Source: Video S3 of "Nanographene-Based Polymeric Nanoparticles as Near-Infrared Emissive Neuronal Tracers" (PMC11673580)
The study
The authors make near-infrared-emissive polymer nanoparticles containing the nanographene DBDNC (DBDNC-NPs) and evaluate them as possible tracers in living cells, including adult mouse dorsal root ganglion sensory neurons cultured for 14 days in two-layered PDMS microfluidic chambers. One chamber holds the cell bodies and the other the axon terminals; microchannels connect them. More medium on the soma side creates a net flow towards the axon side, keeping the two fluidically separated.

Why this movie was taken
To test the nanoparticles in living neurons. They were added only to the axonal chamber, incubated for 6–24 h, then washed out before imaging. Live confocal microscopy; red is DBDNC-NP fluorescence (561 nm excitation), and grey appears to be a transmitted-light image. One tall panel spans part of the device; its ends are not labelled in the frames. No clock or labelled scale bar is visible. The methods give about 1.2 s per frame for live imaging in general, but not specifically for this movie.

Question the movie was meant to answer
Where are the nanoparticles in the device, and do they move, and if so in which direction?

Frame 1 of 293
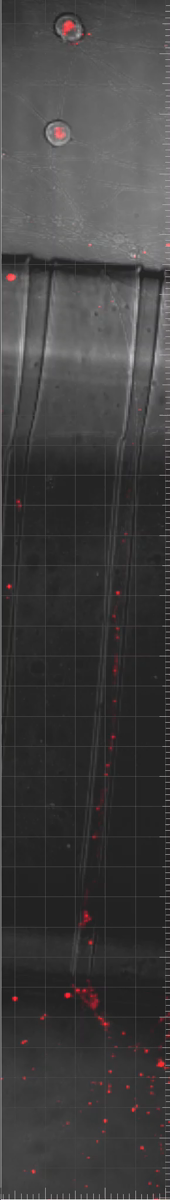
These are sensory neurons from mouse dorsal root ganglia, grown so that each cell's two ends sit in separate fluid: cell bodies in one chamber, axon terminals in the other, and only axons joining them through narrow microchannels. The end with two round, soma-like cells is probably the somatic chamber, and the opposite end, strewn with DBDNC-NP puncta, the axonal chamber where the particles were added.

In other work, axon terminals take up particles by endocytosis, and dynein carries the resulting endosomes along microtubules toward the soma, while kinesins drive outward traffic. The experiment asks whether DBDNC-NPs ride this system.

After 6–24 h of loading, the particles already span the whole route. They cluster densely at the channel mouth, probably on or in a bundle of axons entering it, and continue as a file of separate puncta along that channel, as expected of cargo in discrete vesicles within thin axons. Both round cells also contain signal, which fits earlier delivery from the terminals. Leakage is a less likely source, since the net flow runs toward the axons, but one frame cannot exclude it, nor tell internalised particles from surface-bound ones. Direction of movement is still unknown.

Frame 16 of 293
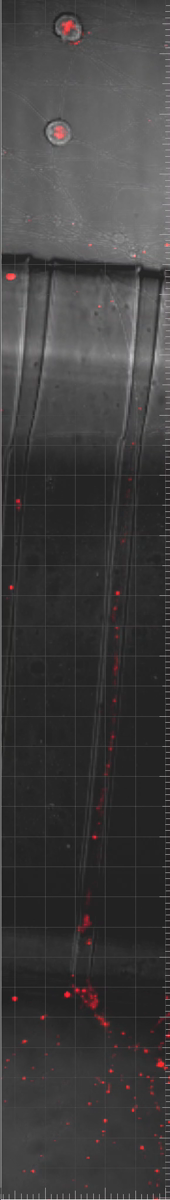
The axon bundle in the loaded channel now shows two behaviours among its DBDNC-NP carriers. Some puncta hold position throughout, such as the bright one partway along the file and another nearer the axonal end. Between them, fainter puncta appear, vanish and change spacing. This mix fits axonal endosomes, some paused or docked and others moving on motors, though focus changes could also make faint puncta come and go. The neighbouring channel's few puncta and most bright spots in the axonal chamber stay fixed, so stage drift or bulk flow is not shifting everything together. Those fixed spots are probably stuck to the substrate or held in stationary compartments.

At frame 2 the clump inside the axonal mouth and its companion punctum jump together toward the axonal chamber, by under a fifth of a soma diameter for the clump. The file, the somatic signal and the brightness of the whole view change in that same step. Motors would not act everywhere at once, so a disturbance or a break in the recording is likelier than transport. The companion then returns most of the way somaward, while the clump barely does. The cluster outside the mouth does not move. Signal in both somata changes outline but stays inside the cells. Net direction remains unresolved.

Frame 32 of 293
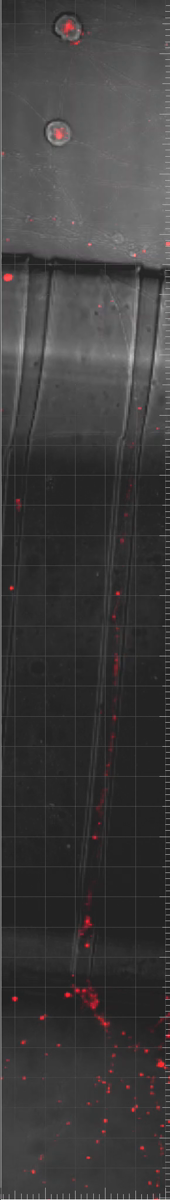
The neurons still hold most of their DBDNC-NP load in paused carriers. The bright punctum partway along the loaded axons and the one nearer the axonal end keep their places, as does the dense cluster outside the channel mouth. Fainter puncta between them keep reshuffling, which fits short motor-driven runs, but none can be followed far enough to give a direction.

The clump just inside the mouth is the exception. It slides a little further toward the somata in successive steps, keeping its shape, while the cluster outside stays fixed. A stretch of axon being drawn inward or a large cargo moving slowly could both do this. At frame 32 the clump and the punctum beside it jump back toward the axonal chamber in one step, as at frame 2, which undoes the slide.

In that same step, a few more puncta appear toward the somatic end of the channel and in the chamber beyond, signal in both somata shrinks, and the whole view changes brightness. Arriving carriers would not appear everywhere at once, so a shared disturbance, a focus change or a break in the recording is likelier, and soma-directed delivery is not shown.

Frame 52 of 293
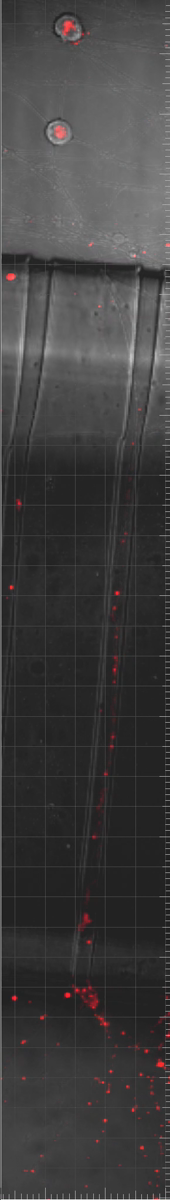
The axons keep exchanging small DBDNC-NP carriers around a few anchored ones. The two bright reference puncta in the loaded channel hold their places, while the fainter ones between them rearrange from sample to sample, still too similar to trace in one direction. In other cultured sensory axons, endosomes taken up at terminals run almost entirely toward the soma with few stops, but endosomes holding fluorescent polymer nanoparticles can stall within seconds under laser light (PMC4674899). Stalled cargo here could therefore be a normal pause, a stuck particle or an effect of imaging.

In the somatic chamber, several puncta along the neurites near the channel entrances gradually fade in place, while signal in the somata, especially the one farther from the channels, broadens. Because this reverses the previous interval's changes, a slow focus shift is the likelier cause, which weakens any suggestion that carriers had arrived there. The clump inside the axonal mouth and its companion also ease back toward the somata, so their earlier joint shift was small and reversible, not progressive outward transport.

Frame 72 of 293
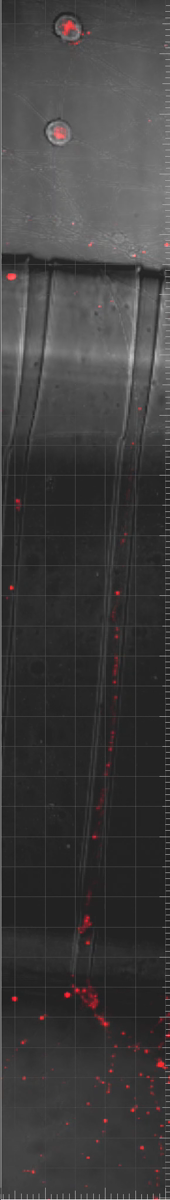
The axons show no visible net delivery of DBDNC-NP carriers. In the loaded channel the two anchored puncta hold, while fainter ones between them change spacing and brightness. Several reappear at nearly the same places along the axons, so carriers may pause repeatedly at preferred sites, as endosomes elsewhere do where microtubules end or organelles block the path. Carriers dipping in and out of focus would look similar, and direction is still unresolved.

The clump inside the axonal mouth first slides a little further toward the somata. Midway through, it and its companion jump together toward the axonal chamber while puncta outside stay put. The companion then largely recoils, but the clump stays close to its displaced position. An elastic recoil of a tethered stretch of axon could move the companion, but the two do not relax alike, so one shared spring is an incomplete explanation.

Some fixed puncta in the axonal chamber line up in strings, probably along terminal branches, so fewer may be stuck to bare substrate than I suggested. Both somata keep their load, with only fluctuating outlines.

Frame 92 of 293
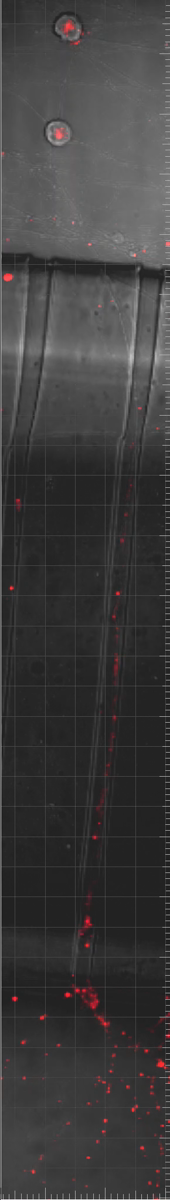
The axons still hold most DBDNC-NP cargo at anchored sites, with small changes around them. Both reference puncta in the loaded channel stay put, while the file between them reshuffles: some spots recur at the same positions, and others appear, such as one midway down the file by the end. No carrier can be traced to give a direction.

The clump inside the axonal mouth and its companion drift slightly toward the somata, then jump together toward the axonal chamber in the last sample, while the dense cluster outside does not follow. The same sample brings extra puncta at the somatic end and more compact signal in the somata, the combination seen around frame 32. Its recurrence at both ends of the device argues for a shared physical disturbance, perhaps a flow pulse or focus change, rather than carriers arriving. A local elastic recoil of axon alone, as I proposed earlier, would not explain the somatic changes.

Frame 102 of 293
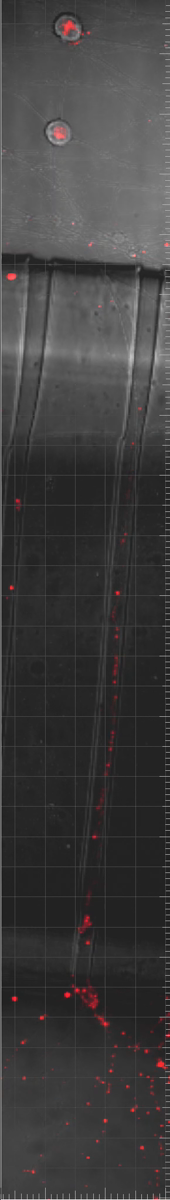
The axons retain their anchored DBDNC-NP carriers while the smaller cargo around them keeps reorganising. Both reference puncta in the loaded channel hold, but the stretch just axonal of the first gains several distinct spots, and one persists through the later samples slightly nearer the somata than a spot that disappears. That could be a short soma-directed run, as dynein would produce, but the two cannot be confidently matched.

Early on, the clump inside the axonal mouth and its companion step back toward the somata. In the same step, somatic-chamber puncta shift slightly the opposite way, and the large aggregate beside the channels changes outline without moving off. Several of those puncta then dim in place. Opposite shifts with no travel fit a focus change better than the flow pulse I offered at frame 92, so the dimming is not good evidence of cargo leaving. Both somata keep their load.

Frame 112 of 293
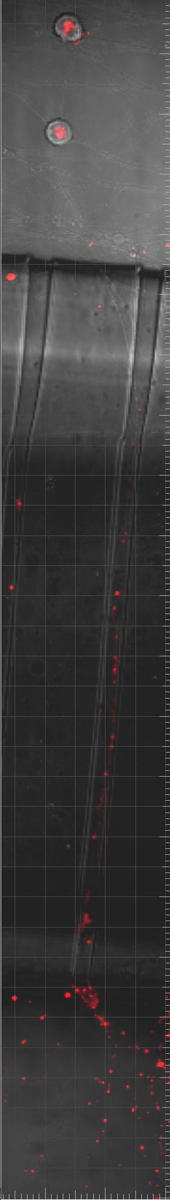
The axons still hold most of their DBDNC-NP cargo in paused carriers, while small ones change around them. Both reference puncta in the loaded channel hold. Just axonal of the first, a spot appears early and stays to the end, while its near neighbours come and go at closely spaced positions. This fits carriers stopping at preferred sites, but none can be followed into place, so direction is still open.

At the axonal mouth, a small punctum on the channel edge brightens, then fades by more than half within one step. In that same step a faint spot appears between two fixed bright puncta outside, and another at the edge of the dense cluster. Neither lies on a path the first was seen to take, and the simultaneous changes in place suggest a slight focus shift rather than cargo entering or leaving. A faint satellite beside the clump's companion also comes and goes. The clump creeps slightly toward the somata without changing shape much, while the cluster outside stays fixed, so part of the axon or its cargo is moving locally. Both somata keep their load.

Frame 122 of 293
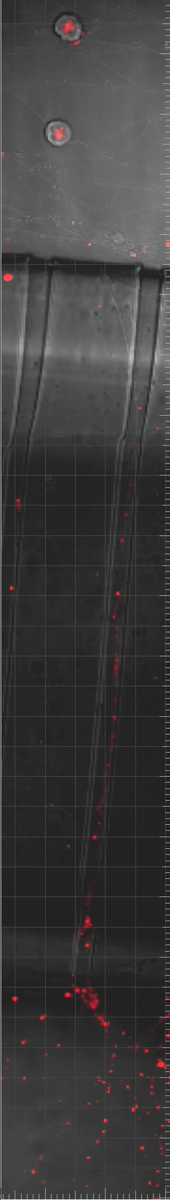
The axons still show no sustained cargo delivery: both reference puncta in the loaded channel hold while small DBDNC-NP carriers reshuffle. Between them, one spot disappears as another appears slightly nearer the somata and then persists. A short dynein-driven hop could do this, but spots already sat at both places earlier, so alternating brightness at two fixed sites explains it as well. In the same step, just axonal of the first reference punctum, a spot disappears as another appears slightly nearer the terminals. The candidate moves therefore point both ways.

The channel-edge punctum that had faded at the axonal mouth returns in place, dims and brightens again, supporting intensity or focus fluctuation over cargo entry. The clump inside the mouth continues its slow slide toward the somata.

At frame 122 the clump and its companion jump together toward the axonal chamber, the file rearranges abruptly, extra puncta appear at the somatic end, and signal in both somata becomes more compact. Similar joint shifts occurred near frames 2, 32, 62 and 92, so they recur roughly every 30 frames. That regularity points to periodic refocusing, a rhythmic disturbance or replayed footage rather than transport. If footage repeats, the recurring positions I read as preferred pause sites would not be independent evidence for them.

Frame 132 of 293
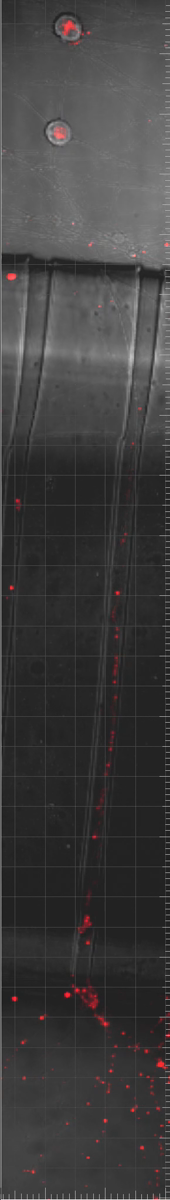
The axons again show small DBDNC-NP carriers changing around anchored ones, but this is probably the same biology replayed. Just after the joint shift at frame 122, the clump inside the axonal mouth and its companion step back toward the somata, the large aggregate beside the channels changes outline, and puncta near the somatic entrances fade in place. Frames 92–102 followed the same order, and fading puncta would have to recover each cycle, so a loop of about 30 frames is likelier than a rhythmic disturbance.

The axonal file also holds unchanged for several frames, then rearranges all at once, so each acquired image is probably held. The persistence I read as pausing is therefore partly playback, and the gaps between images are too coarse to match carriers. The anchored puncta and the signal in both somata remain secure findings; the reshuffling still fits moving endosomes, but direction is unresolved.

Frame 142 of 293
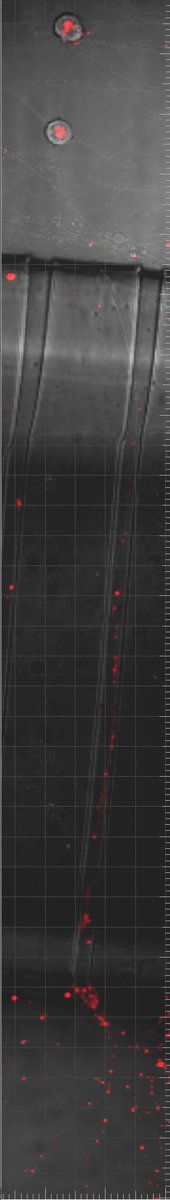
The axons keep most of their DBDNC-NP cargo in anchored carriers while fainter puncta change between them, and this is almost certainly the same stretch of axonal life shown at frames 102–112. A faint spot appears just axonal of the first reference punctum and stays. Beside the companion of the mouth clump, the satellite comes and goes. The channel-edge punctum then fades in one step, just as a faint spot emerges between the two fixed puncta outside. Living vesicles would be very unlikely to repeat that sequence, so the loop of about 30 frames is now well supported.

With images held for about three frames, perhaps only ten independent snapshots exist. The clump's joint jumps near frames 32, 62, 92 and 122 are thus probably the restart of the loop, and no longer support an elastic axon recoil.

The rearrangements within one cycle could still be endosomes moving on motors, but the direction remains unproven. Both somata keep their load.

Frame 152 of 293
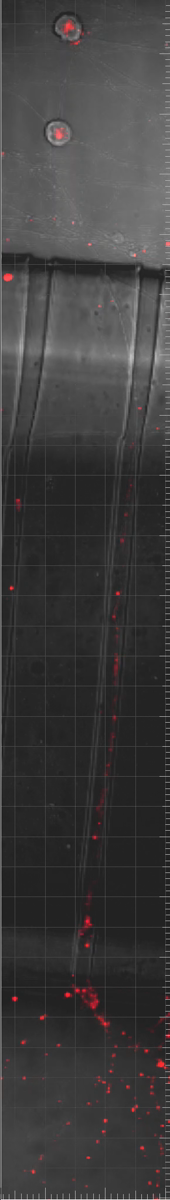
The axons still carry most DBDNC-NP cargo in anchored carriers, with fainter puncta changing between them, and this interval replays frames 112–122. The channel-edge punctum returns in place. Between the two reference puncta, one spot is replaced by another slightly nearer the somata, but a spot close to the first position later reappears. My earlier "possible dynein-driven hop" is therefore weak, and it is one ambiguous event, not two.

The last sample brings the expected joint shift of the mouth clump and its companion, together with denser signal in the file and more compact signal in both somata. That is the loop restarting. In real time, then, the clump does not jump outward at all: within each cycle it creeps only toward the somata, and it is still doing so here before the restart. The companion does not keep pace with it, so a local displacement of the axon remains as likely as slow carriage of cargo.

What remains is where the cargo sits: terminals, axons and somata all hold particles. Retrograde endosomal transport during the long loading period probably explains this, but the movie has not shown it directly.

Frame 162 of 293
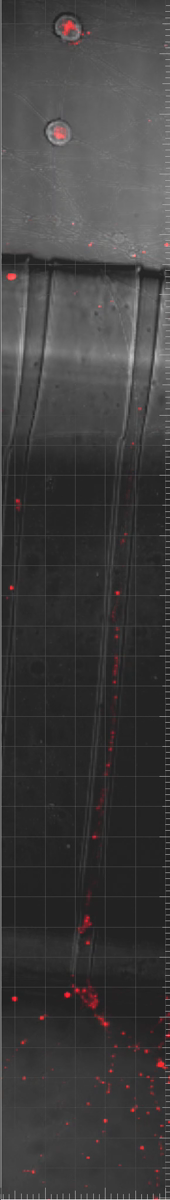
The axons are replaying the opening of the same short sequence, so this interval adds no independent transport event. The anchored DBDNC-NP carriers hold, and the stretch just axonal of the first reference punctum resolves into several distinct spots, as after frames 92 and 122. They appear between held images rather than travelling in from either end, so their direction cannot be read.

In the somatic chamber, puncta beside the neurites near the channel entrances fade almost completely in place, while two brighter neighbours persist and one gains a small satellite. Uniform bleaching would not spare those neighbours, so carriers drifting out of focus is the likelier cause; departure between images remains possible.

Endosomes in other neurons often move around a micrometre per second. If so tall a view took many seconds to acquire, a running carrier would change place entirely between snapshots, leaving mainly paused cargo recognisable. Both somata keep their load.

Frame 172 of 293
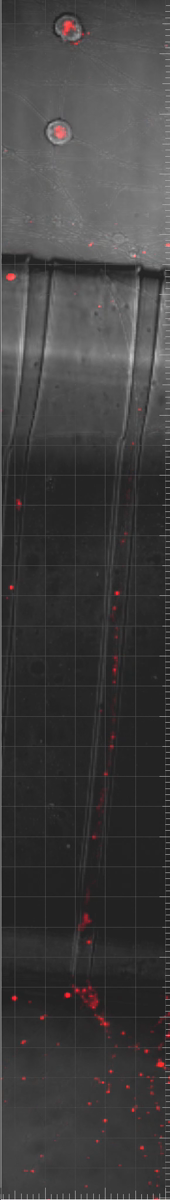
The axons again keep their large DBDNC-NP carriers anchored while small ones reshuffle, replaying the events of frames 102–112 and 132–142. A spot just axonal of the first reference punctum stays through successive images, while a second beside it appears and is gone in the next, too briefly to give a direction.

At the axonal mouth, the channel-edge punctum fades almost completely in one step as a faint spot appears between the two fixed puncta outside. Those fixed puncta stay equally sharp, which weakens my earlier focus-shift explanation, although their brightness could hide a small one. The new spot then holds its place across two images, so it is probably attached to the substrate or a thin terminal branch rather than drifting freely. Nothing links it to the vanished punctum. Both somata keep their load, with no visible delivery.

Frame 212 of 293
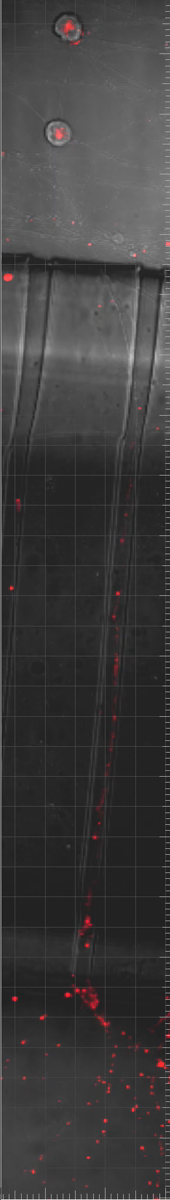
The axons show no new transport here: the current state matches frames 122 and 152. The span since frame 172 finishes one pass of the loop, restarts near frame 182, plays a whole further pass and restarts again at frame 212. The clump inside the axonal mouth and its companion again lie further toward the axonal chamber, and both somata keep their load.

The restart is still informative about the neurites in the somatic chamber. Puncta that had faded beside them are bright again at almost the same places. In real time they start bright and then dim, so this is not cargo arriving. Two of these puncta keep their positions beside small refractile structures and lie slightly further from the channels than at frame 172, although the channel entrance itself has not moved. These DBDNC-NPs are therefore probably held in or on neurites, and a small displacement of the neurites or a focus change explains their shift better than vesicle transport. Whether they are internalised, and which way mobile carriers travel, remain unresolved.

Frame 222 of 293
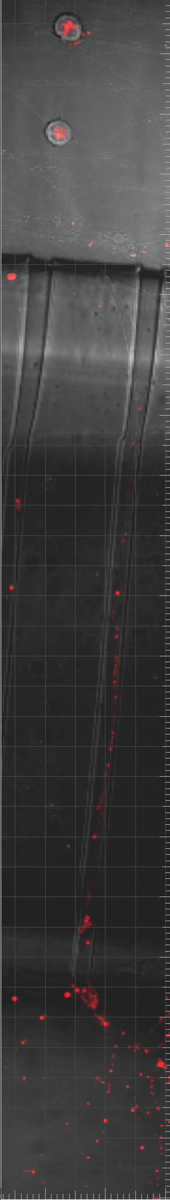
The axons hold some of their smaller DBDNC-NP carriers in real pauses as well as the large anchored ones. This is a replay of the loop's opening, but it contains several distinct images. Just axonal of the first reference punctum, several spots appear after the restart and stay at nearly the same places across successive images, while faint neighbours come and go. Their persistence is therefore not only playback, although they may simply be stuck rather than pausing between motor runs.

In the somatic chamber, the puncta near the channel entrances fade at different steps: one dims almost at once, while two others last until the final image. A brighter neighbour stays steady, and another gains a small satellite. A single focus shift would explain this only if the puncta lie at different depths, so small independent movements of carriers or neurites remain possible. None can be traced towards a soma, and both somata keep their load.

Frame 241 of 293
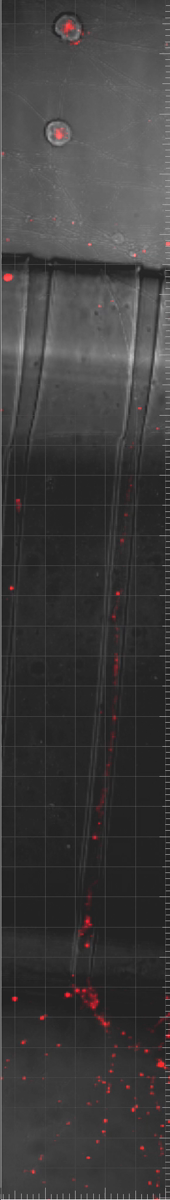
The axons at the channel mouth may be carrying their large DBDNC-NP clump very slowly toward the somata. Although this is the end of the replayed loop, distinct images show the clump's bright head, its edges and its fainter tail all lying progressively further somaward, while bright puncta just outside stay fixed. From the loop's start to its end the clump moves by a little under a fifth of a soma diameter, so this is a slide of the whole clump rather than only brightness redistributing within it. Its companion takes one further small step and then settles. Cargo pulled slowly along would look like this, but so would a segment of axon being drawn in or relaxing. The jump back toward the axonal chamber in the last image is the loop restarting.

The channel-edge punctum dims as a faint spot appears between the two fixed puncta outside, then recovers as that spot disappears. The spot's loss weakens my suggestion that it was attached; it may be a drifting particle or one leaving focus. Fine carriers in the channel still cannot be traced, and both somata keep their load.

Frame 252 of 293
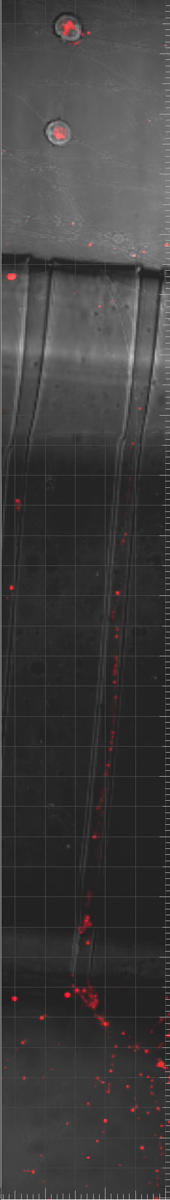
The somata are probably holding their DBDNC-NPs in several separate compartments that rearrange inside the cell, although this is the loop's opening again and not new time. The cell nearer the channels keeps a steady outline while its signal changes from one patch to two lobes and back to a compact patch. In the farther cell, the signal broadens and a few small puncta stay at its edge. Sensory neurons usually sort retrogradely delivered cargo into endosomes and lysosomes around the nucleus, so jostling of these is plausible; focus could also change the shape.

In the loaded axons, one spot disappears as another appears slightly nearer the somata and persists for two distinct images. That is compatible with a dynein-driven run, but neighbouring spots change in the same step, so the match is unproven. Puncta near the somatic entrances again fade in place, without visible delivery.

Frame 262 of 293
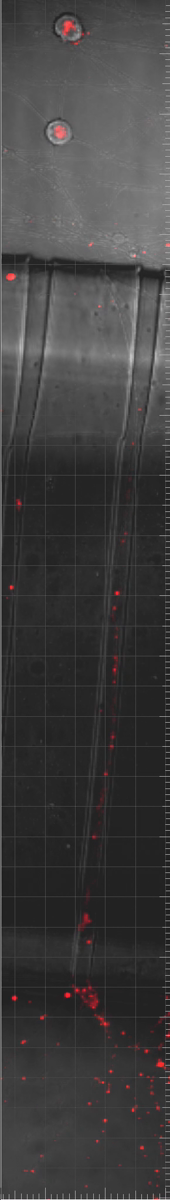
The axons again show no net delivery: this interval repeats frames 102–112 and later passes, in about four distinct images. Just axonal of the first reference punctum, two smaller DBDNC-NP carriers keep their places while their neighbours change at each step, so moving or flickering cargo lies among stalled carriers in the same bundle. No carrier can be traced far enough to give a direction.

Outside the mouth, a spot appears between the two fixed puncta as the channel-edge punctum nearly vanishes, then holds through the next image. A free nanoparticle in medium would normally diffuse several micrometres within seconds, so brief tethering to the substrate or a terminal branch is likelier than the free drift I allowed at frame 241. A spot at the cluster's channel-facing edge also appears and stays, without advancing into the channel. Both somata keep their load.

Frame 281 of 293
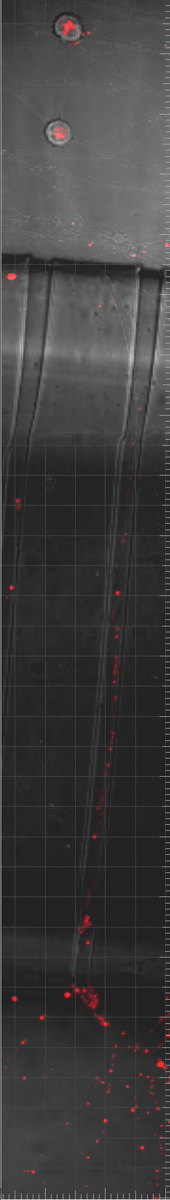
The axons still deliver no visible cargo to the somata. After the last few images of the loop it restarts at frame 272, and the neurons return to the state at frames 122, 152 and 212.

Outside the channel mouth, the spot between the two fixed puncta vanishes as the channel-edge punctum returns. After the restart it shows again at the same site for two images, then fades. Returning to one place favours a tethered particle flickering or passing through focus over drift. The two spots mostly alternate, so they may lie at slightly different depths, although both are weak in the last image before the restart.

Before the restart the mouth clump completes its slow slide toward the somata. At the restart it and its companion jump back together toward the axonal chamber, the companion also shifting sideways. The companion then recoils along the channel within one image, whereas the clump stays put. Because the two move together only at the restart and separately within the loop, they are probably not one cargo being carried; local axon displacement, or slow movement of the clump alone, fits better. Both somata keep their load, and direction of the small carriers remains unresolved.

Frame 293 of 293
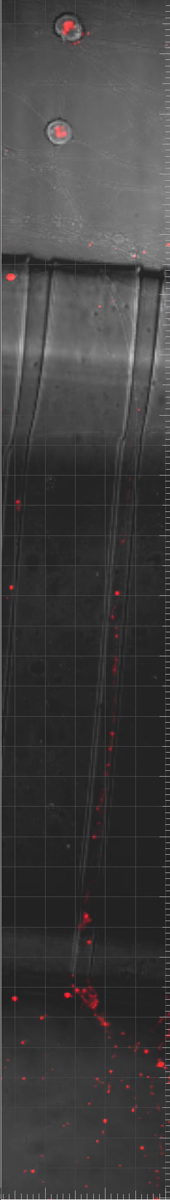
The axons end as they began, holding their large DBDNC-NP carriers while smaller ones change between images, in a replay of frames 102–114. Just axonal of the first reference punctum, spots appear and vanish at closely spaced sites, none traceable along the bundle. Inside the mouth, the clump dims and brightens, and its head, edges and tail all move slightly further toward the somata while the cluster outside stays fixed. That is a real local slide, but it shows only that a clump, or the axon holding it, shifts inward by a fraction of a soma diameter. Its companion settles very slightly somaward, still too little to call a run. Outside, the spot between the fixed puncta holds while the channel-edge punctum is dim, then vanishes as the latter returns.

After axon-only loading, particles lie in terminals, channel axons and both somata, against the net flow. Terminal uptake and dynein-driven retrograde transport probably explain this, but these few looped snapshots do not show the journey or exclude leakage. They show where the cargo is, not convincingly which way individual carriers move.

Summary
Sensory neurons join the two chambers through axons in microchannels. In other cultured sensory neurons, terminals endocytose ligand-coated particles and dynein carries the endosomes to the soma at about 2 µm/s (PMC4674899). Here, after axon-side loading for 6–24 h, DBDNC-NPs already span the route at frame 1: puncta among the terminals, a dense cluster at one channel mouth, a file along that channel, and signal in both round, soma-like cells. Throughout, large puncta in the channel and outside its mouth hold their places, while fainter ones appear, vanish or change spacing. That fits moving endosomes among stalled ones, but also focus changes.

The footage loops about every 30 frames, restarting near frames 2, 32, 62, 92, 122, 152, 182, 212, 241 and 272. It holds ten distinct images, matched one for one by the paper's companion movie of this field; their real spacing is unknown. The abrupt jumps of the mouth clump are restarts. Within each cycle the clump instead slides steadily somaward, by a little under a fifth of a soma diameter. Signal in the farther soma rises over the first images and then levels off, while transmitted brightness also changes, so no delivery to the somata can be claimed.

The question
The movie answers this partly. Location is clear from frame 1 and unchanged at 293: particles lie in the axonal chamber, along the loaded channel, near the somatic entrances and at both somata, although the frames cannot prove they are internalised. Movement of small carriers is only suggested, because they reshuffle between images while the large ones stay. Their direction is not shown. A spot replaced by one nearer the somata in the first step of each loop (frames 94–95) is a somaward candidate, but at frames 112–113 a neighbouring pair changes toward the terminals. Over the whole file, image-to-image changes lean slightly somaward, but no more than chance ordering of the images could give. The one consistent directional movement is the mouth clump's somaward slide, and that may be the axon shifting. Particles at somata against the net flow probably travelled retrogradely, but this is inferred from the end state. Leakage is not excluded, somatic autofluorescence has no unloaded control here, and no visible neurite links these somata to the loaded channel.

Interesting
First, the clump inside the channel mouth slides somaward while the cluster just outside does not move (frames 92–121, repeated in each loop). It could be a large cargo hauled slowly by dynein, or a stretch of axon being drawn in. I am confident of the slide, not of its cause. Labelling the axon membrane beside the particles would show whether cargo moves relative to its axon, and a dynein inhibitor would test the motor.

Second, most of the large carriers stand still. This could be an uptake site, a traffic jam, particles stuck to axons, or light-induced stalling, as seen for other polymer nanoparticles in sensory axons (PMC4674899). Surface-fluorescence quenching, a cell-free device and lower laser power would separate these. The neighbouring channel looks emptier, but it leaves the field partway along, before the densest stretch; where both are visible, about two or three puncta face four to six, so unequal loading is not established.

Third, somatic signal forms separate patches that change shape (frames 241–252). These may be endosomes or lysosomes storing particles; I am moderately unsure, since focus could alter the outlines. LysoTracker co-imaging in z-stacks, with unloaded somata as control, would test storage.

